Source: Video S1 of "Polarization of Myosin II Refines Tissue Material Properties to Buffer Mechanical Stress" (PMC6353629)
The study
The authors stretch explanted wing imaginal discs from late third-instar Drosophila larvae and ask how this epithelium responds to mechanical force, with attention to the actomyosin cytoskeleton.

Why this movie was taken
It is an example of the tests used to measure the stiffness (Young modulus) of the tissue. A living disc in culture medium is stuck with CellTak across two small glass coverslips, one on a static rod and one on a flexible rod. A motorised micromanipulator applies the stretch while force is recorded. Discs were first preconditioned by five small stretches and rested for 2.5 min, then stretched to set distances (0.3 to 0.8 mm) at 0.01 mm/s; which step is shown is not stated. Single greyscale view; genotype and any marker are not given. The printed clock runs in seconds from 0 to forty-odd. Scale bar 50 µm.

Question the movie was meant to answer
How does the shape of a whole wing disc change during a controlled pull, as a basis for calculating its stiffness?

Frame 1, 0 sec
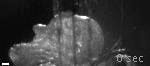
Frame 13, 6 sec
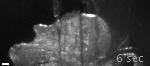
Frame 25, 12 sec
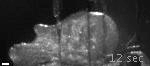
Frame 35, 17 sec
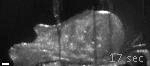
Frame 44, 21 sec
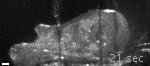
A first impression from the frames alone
The site of greatest extension migrates across the disc. Seen: tissue just inside the static edge gives most in the first 6 s, and the pouch-side half gives more from 6 to 12 s. Displacement is then graded until about 31 s. After that, roughly two-fifths of each new gap opens beside the moving edge while the middle moves almost as a block. Inference: regions may be recruited in sequence, with hinge slack first, then each region stiffening and passing extension to the next softer one. If so, a single Young modulus from gap strain averages different regions at different times. Loss of grip on the pouch side could mimic the last step.

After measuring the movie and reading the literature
Stretched wing disc slips on its glass holders
In one fly wing disc pulled between two pieces of glass, tissue slid on the moving glass late in the pull, which explains about half of the final "stretching" beside that glass, and we find no good sign of a stretch zone travelling steadily across the disc.

The disc was not reversed, there is no force trace, and this is one disc in one pull; what follows is limited to it.

A wing disc glued across two coverslips is pulled until the open gap is 4.3 times its starting width. The first reader saw the place of greatest extension move from the static to the pouch side and suggested that regions are recruited in turn.

The ends of that description hold. The pouch-side third gives 0.14 of the gain in the first 6 s and 0.33 in the next, and 0.41 in the last 6 s while two middle beads move as a block. In between the share falls to 0.20-0.23, so the zone does not migrate steadily.

Does tissue on the glass stay put? Not late in the pull. At 19 of 19 measurable sites over the moving coverslip, tissue lags the glass more in frames 59-88 (0.73-0.91 of its speed) than in frames 1-43 (0.90-1.02), and the far margin of the pouch moves inward at row 36. On the static side tissue is drawn toward the gap at 15-24% of edge speed from the start, and the upper margin passes from behind the glass into the gap. Part of the early gain inside the static edge is thus inflow.

With inflow subtracted, the pouch-side excess is gone or small at 29-37 s. In the last 6 s slip removes about half of the opening beside the edge. Measured from bead A the rest is proportionate (0.22 for 0.27 of the length), but landmarks nearer the edge leave an excess (0.25 and 0.34 for 0.10 and 0.12), and one bead pair across the edge grows x1.18 against x1.09 for the gap. Those marks are faint and sit close together, so a real late stretch at the glass edge is possible and not shown. The early excess in the middle third may be slack; folds cannot be resolved at 150 x 66 px.

Seen: slip and inflow. Inferred: loss of CellTak grip as the cause. Untested: stiffening, hinge slack, and any effect on the published modulus, which uses the linear part of the curve with a gauge length I did not find. Fig S1B marks the edges of what appears to be this disc; Fig S1C plots one global strain per test. Slippage is a known fault of soft-tissue tests (PMC9041186); an earlier wing disc stretcher reports homogeneous strain in its field (PMC3808387). The finding is mainly a caution about using edge distance as strain.

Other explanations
1. Sequential recruitment of regions that stiffen in turn (about 12%). For: raw shares end on the pouch side; A-B becomes a block; a near-edge excess survives correction in the last 6 s. Against: not monotonic; excess gone or small in 59-76; the middle third takes the largest corrected share in 6 of 6 intervals, though the margins are small in the last two. Needs force trace and reversed disc: not available.
2. Real late strain concentration at the moving edge, from a stress riser at the glass or thinning of the pouch (about 45% as a contributor to the last 6 s). For: B-C x1.18 against x1.09. Against: C faint, one pair, one interval; 44-59 and 59-76 show the reverse (1.11 v 1.21; 1.15 v 1.18).
3. Unfolding of slack early (about 50% as contributor to frames 1-13). For: middle third 0.47 of gain for 0.32 of length. Against: no fold resolved; earliest landmark positions uncertain.
4. Pouch margin curling or lifting (about 25%, may coexist). For: bright rim breaks up from about frame 64. Against: windows well inside the margin lag too.
5. Tracking or scaling artefact (under 5%): synthetic shift recovered, static edge steady.

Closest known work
Nearest: PMC9041186 (passages opened): slippage from clamps is widely observed in soft-tissue tensile tests, distorts strain and is bypassed by optical local strain. Same effect; different tissue, size and clamp.
PMC3808387 (passages opened): wing disc on poly-lysine between a slide and a moving coverslip; strain homogeneous within the field of view, no creep. Same tissue and geometry; different adhesive, no slip account in passages read.
PMC6353629 (opened): source; global strain only.
PMC9202137 (abstract only): slippage of tendon in grips.
Left as new: only the size and timing of slip in this one video.

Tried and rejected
Velocity bins within 3 px of a glass edge (they read the line). My first claim that slip explains the whole late excess: true for bead A, rejected after landmarks B and D left a remainder in frames 76-88. Bead tracks as the main slip measure: B is not clearly seen before about frame 31 and gives negative raw shares in 25-44 (-0.10); C fades after frame 64. Distal outline: row 36 moves inward 4.9 px, but rows 28 and 32 are uneven near the frame border (27.0-30.0 and 26.6-31.7 px after frame 70). Hold phase (frames 88-95): edge and landmarks drift back together by 0.5-1.5 px; too short to test creep.

